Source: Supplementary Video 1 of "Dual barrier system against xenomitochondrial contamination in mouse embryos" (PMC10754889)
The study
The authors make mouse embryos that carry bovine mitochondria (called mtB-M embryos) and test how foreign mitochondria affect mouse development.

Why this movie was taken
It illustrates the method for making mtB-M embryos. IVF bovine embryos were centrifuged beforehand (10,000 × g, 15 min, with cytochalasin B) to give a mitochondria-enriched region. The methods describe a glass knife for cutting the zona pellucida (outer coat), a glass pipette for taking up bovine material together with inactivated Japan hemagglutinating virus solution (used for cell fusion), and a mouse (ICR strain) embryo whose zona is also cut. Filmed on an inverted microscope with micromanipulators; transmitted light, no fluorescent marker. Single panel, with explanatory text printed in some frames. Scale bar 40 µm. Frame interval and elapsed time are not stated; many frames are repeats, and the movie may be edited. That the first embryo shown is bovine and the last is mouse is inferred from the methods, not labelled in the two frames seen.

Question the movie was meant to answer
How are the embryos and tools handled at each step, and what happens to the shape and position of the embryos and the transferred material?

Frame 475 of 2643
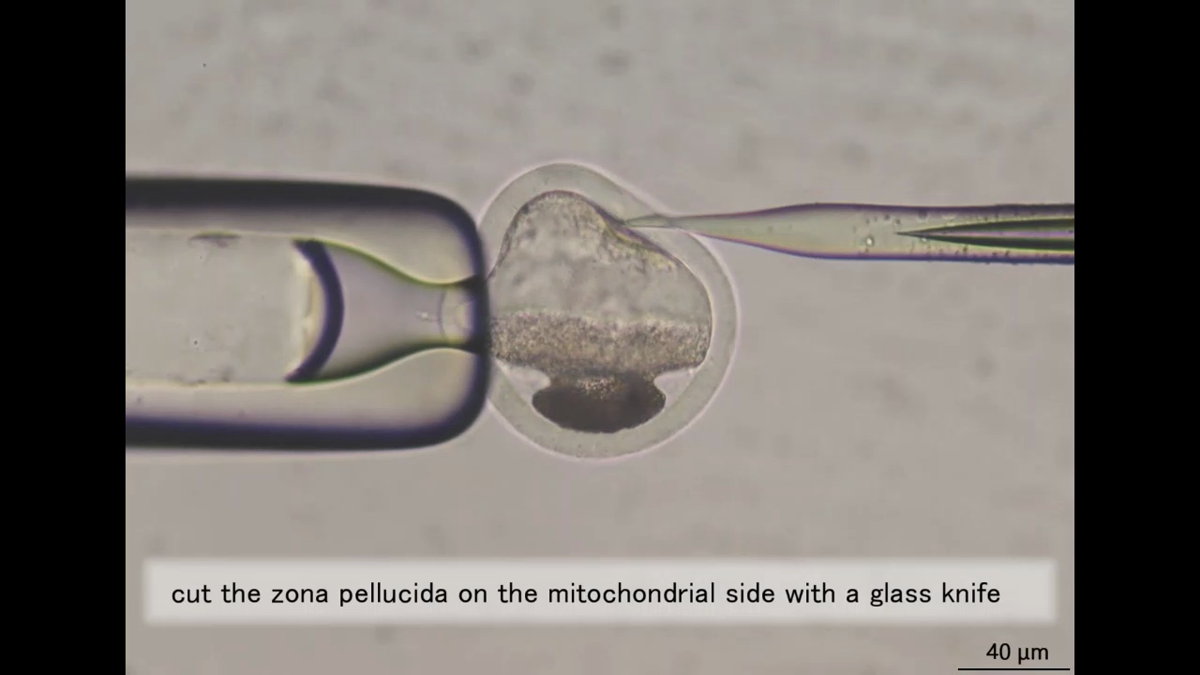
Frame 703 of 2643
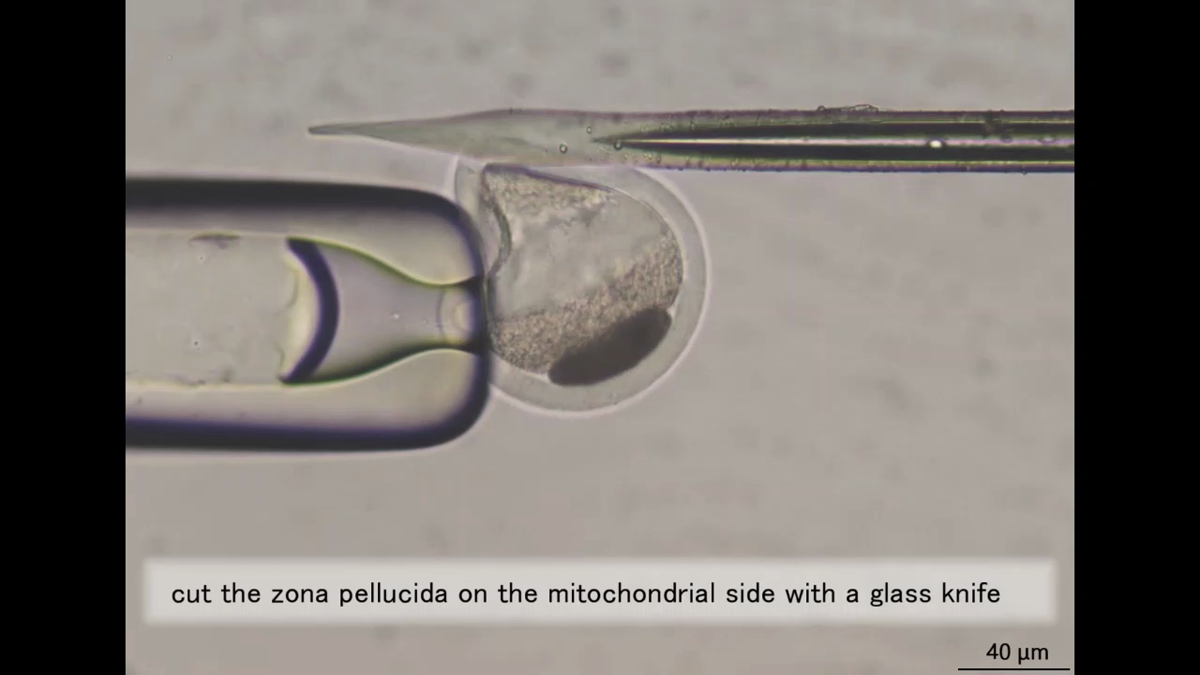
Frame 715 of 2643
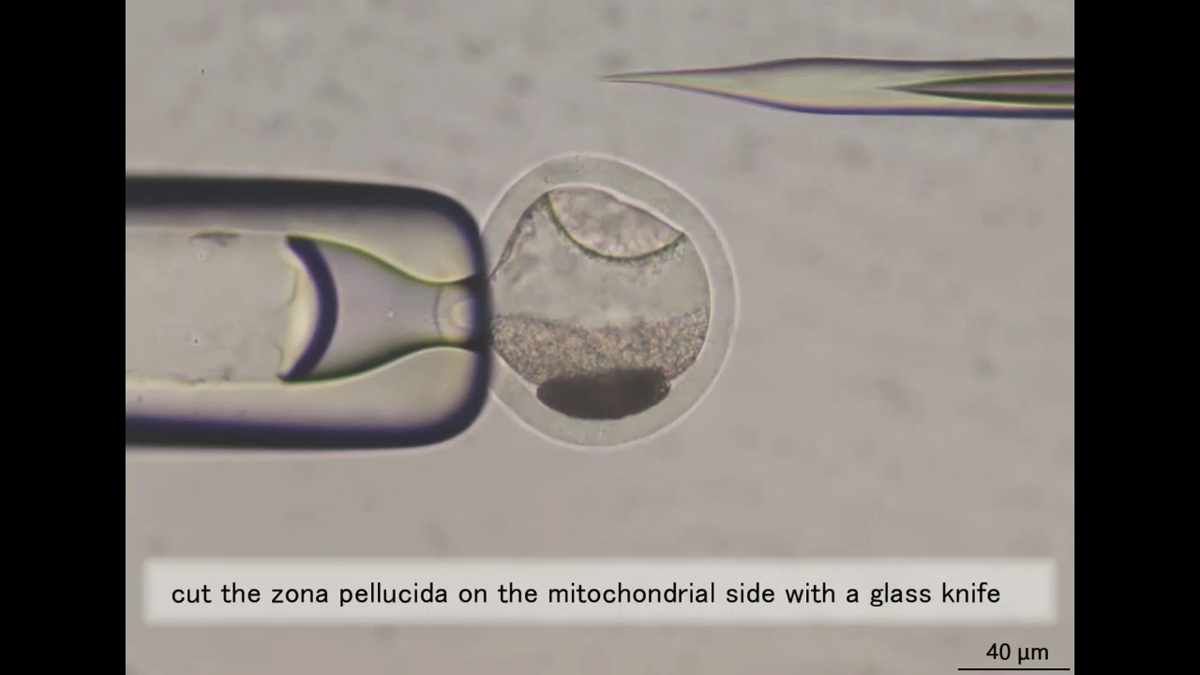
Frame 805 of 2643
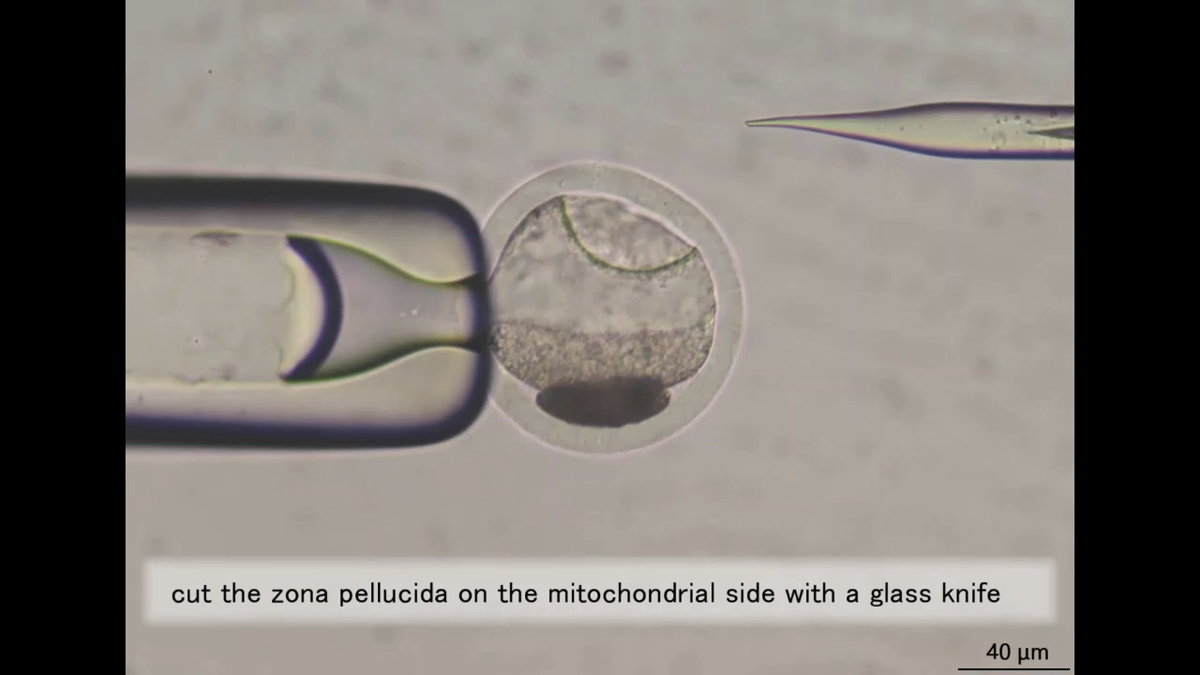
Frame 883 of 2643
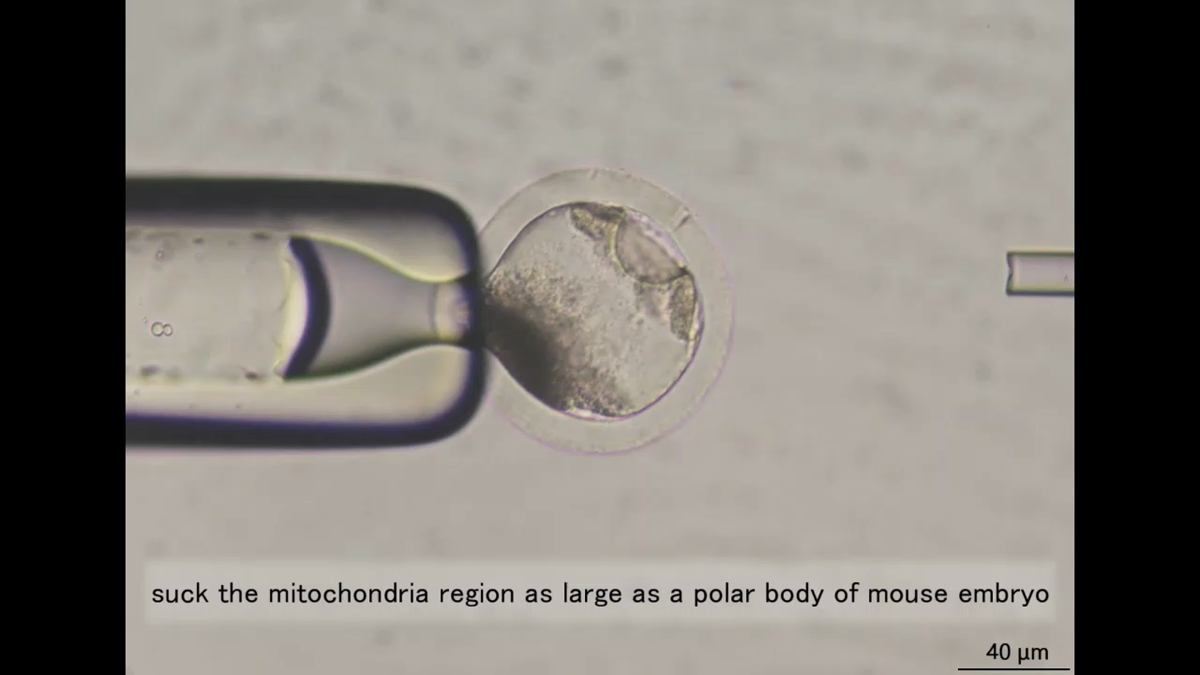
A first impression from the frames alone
The lasting hollow in the donor covers much of the territory the authors shaded as the mitochondrial cap. Seen: the shaded crescent (frame 260) and the sharp bowl left after the knife (715-805) share nearly the same pole, width and depth. In the later donor (883) a similar bowl separates two coarse granular clumps. Inference: the blade may not make a random dent. The organelle-packed cap may yield or split as a mechanical unit along its boundary with the paler cytoplasm, then hold that shape. If so, stratification changes local stiffness, and the knife pushes the cargo aside before sampling. The sampling pipette later aims at a clump beside the hollow, which fits. Alternatives: a simple blade imprint in a cytochalasin-softened cortex, or a pinched-off pocket. The mottled interior leaves open whether the bowl contains fluid or cytoplasm.

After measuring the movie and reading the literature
Knife dent over mitochondria is probably a fluid pocket
When the coat of a centrifuged cow embryo is cut, a lasting hollow appears over its mitochondria-rich end; in the two clips available it looks like a fluid-filled dent that bends the mitochondrial layer inward, and not like a split along that layer.

Two limits come first. No movie shows a cut at another pole, an uncentrifuged bovine embryo, a dye or a force, so stiffness and cause are untested. And there are only two donor clips, perhaps of one embryo.

The centrifuged bovine embryo is layered into a granular cap that the authors shade as mitochondria, pale cytoplasm, a granular band and a dark lipid bud. After a glass knife passes under the zona, a sharp hollow sits at the cap end. It is real: absent before, stable from frame 711 to 806 (template correlation 0.87-0.95, at most 0.31 earlier). The second clip also has one.

The match with the shaded cap is loose. The hollow covers 49-57% of the crescent, is about three quarters as wide, reaches deeper and sits 6-13 degrees towards the knife; its floor curves the opposite way to the cap's lower boundary. The shared pole carries little weight, because the caption says the cut is made on the mitochondrial side.

The granules line the inner side of the floor, their texture fading to the pale-cytoplasm level within about 30 pixels. The same fringed edge is visible under the blade in the first push and gone when the blade eases at 541. In the second clip, the pipette presses the zona and the hollow empties. It stays closed after the pipette backs off, with the granules one continuous band, and is open again once the pipette has entered. So in that one event the hollow behaves as a space outside the cell, and the layer is not split. A plastic dent or a closed cytoplasmic pocket fits poorly.

Where the fluid comes from is less certain. In the first donor, clear wedges round the lipid-bud neck nearly vanish during the second knife pass (hull deficit of the dark body 872-1,360 pixels before, 244-278 after). Their estimated volume is about 70% of the hollow's. But a 1% change in zona radius, which does occur at 711, is worth about 2e5 cubic pixels, so this budget cannot prove transfer; the neck did not clearly re-expand when the first dent rebounded; and the second clip suggests the slit lets fluid pass. Medium entering through the slit is a serious rival. The release itself falls in a jump between 706 and 711.

The Methods passages, Figures 1-4 and the supplement text do not mention the hollow, nor do the passages read of the 2015 method paper. Tool dents in oocytes are ordinary. What remains is a modest practical remark: cutting can leave a fluid pocket over the cargo, which the pipette enters first.

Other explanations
A. Cap yields or splits as a unit along its lower boundary (first reader): about 5%. For: same pole, partial overlap, two separate clumps at 886. Against: opposite curvature, 49-57% coverage (1 donor), granules beneath the floor, first dent rebounds, one continuous band when the hollow collapses (1 of 1). The shared pole is chosen by the operator: the caption says to cut on the mitochondrial side.
B. Plastic blade imprint in a cytochalasin-softened cortex, not held open by fluid: about 5% alone; softening may contribute. For: cytochalasin B is in the centrifugation medium; the deeper last pass leaves the dent. Against: first dent rebounds; in clip 2 the hollow stays closed after it is emptied (981-991).
C. Pinched-off cytoplasmic pocket or vesicle: about 5%. For: mottled interior (sd 4.7 against 2.1 in pale cytoplasm). Against: collapses, reopens and admits the pipette without visible rupture.
D. Medium entering through the slit, in place of displaced perivitelline fluid: about 35% as the main source. For: slit visible at 886, emptying and refilling in clip 2. Against: the neck wedges close during the same knife pass.
E. Local stiffness of the layer: cannot tell. The uncentrifuged mouse egg pressed at 2331-2486 shows no hollow at 2511 (1 of 1), but species, tool and zona differ, so it is no control.
F. Edit or focus artefact making the hollow: about 3%; stable over 711-806 and already seen under the blade.

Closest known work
Nearest opened: PMC4586891 (passages and captions, figure images not viewed), the same group's 2015 method paper. Same: centrifuged bovine embryos, knife cut on the mitochondria-enriched side, cytochalasin B in the cutting medium, Tom20 and cytochrome c in the enriched domain. Different: no hollow, fluid pocket or donor mechanics in the passages read. Left as new: only the description of a collapsible pocket over the layer, in 2 clips.
PMC9319074 (opened): oocyte as zona plus viscoelastic cytoplasm under pipette load. Same: tool-induced deformation. Different: porcine, not stratified, zona and cytoplasm bonded, so no fluid gap.
PMC9648687 (opened): cytochalasin B in mouse oocyte enucleation and mitochondrial aggregation. Different: no dents in passages read.
PMC7979617 (abstract opening only): visco- and poroelastic zona response.
Tatham 1996 (centrifuged bovine oocytes): seen only in the 2015 reference list, not opened.

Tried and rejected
Automatic zona fit on rays: rms 10-14 px, discarded; Hough circles with three centres used for overlap, and ellipse fits later for size (at 541 only 107 of 125 points fit, because the knife still distorts the zona). Automatic bowl segmentation by greenness failed in several frames (chord 79-142 px for the same hollow), so it is not used; template matching and a hand outline replaced it. Background registration for drift: uninformative. Lipid-body solidity is lower in some early frames (0.795) than the 0.84-0.86 first measured, so the threshold matters. Volume budget as proof of transfer: rejected, zona-size error is of the same order. Micrometre sizes: scale bar doubtful.

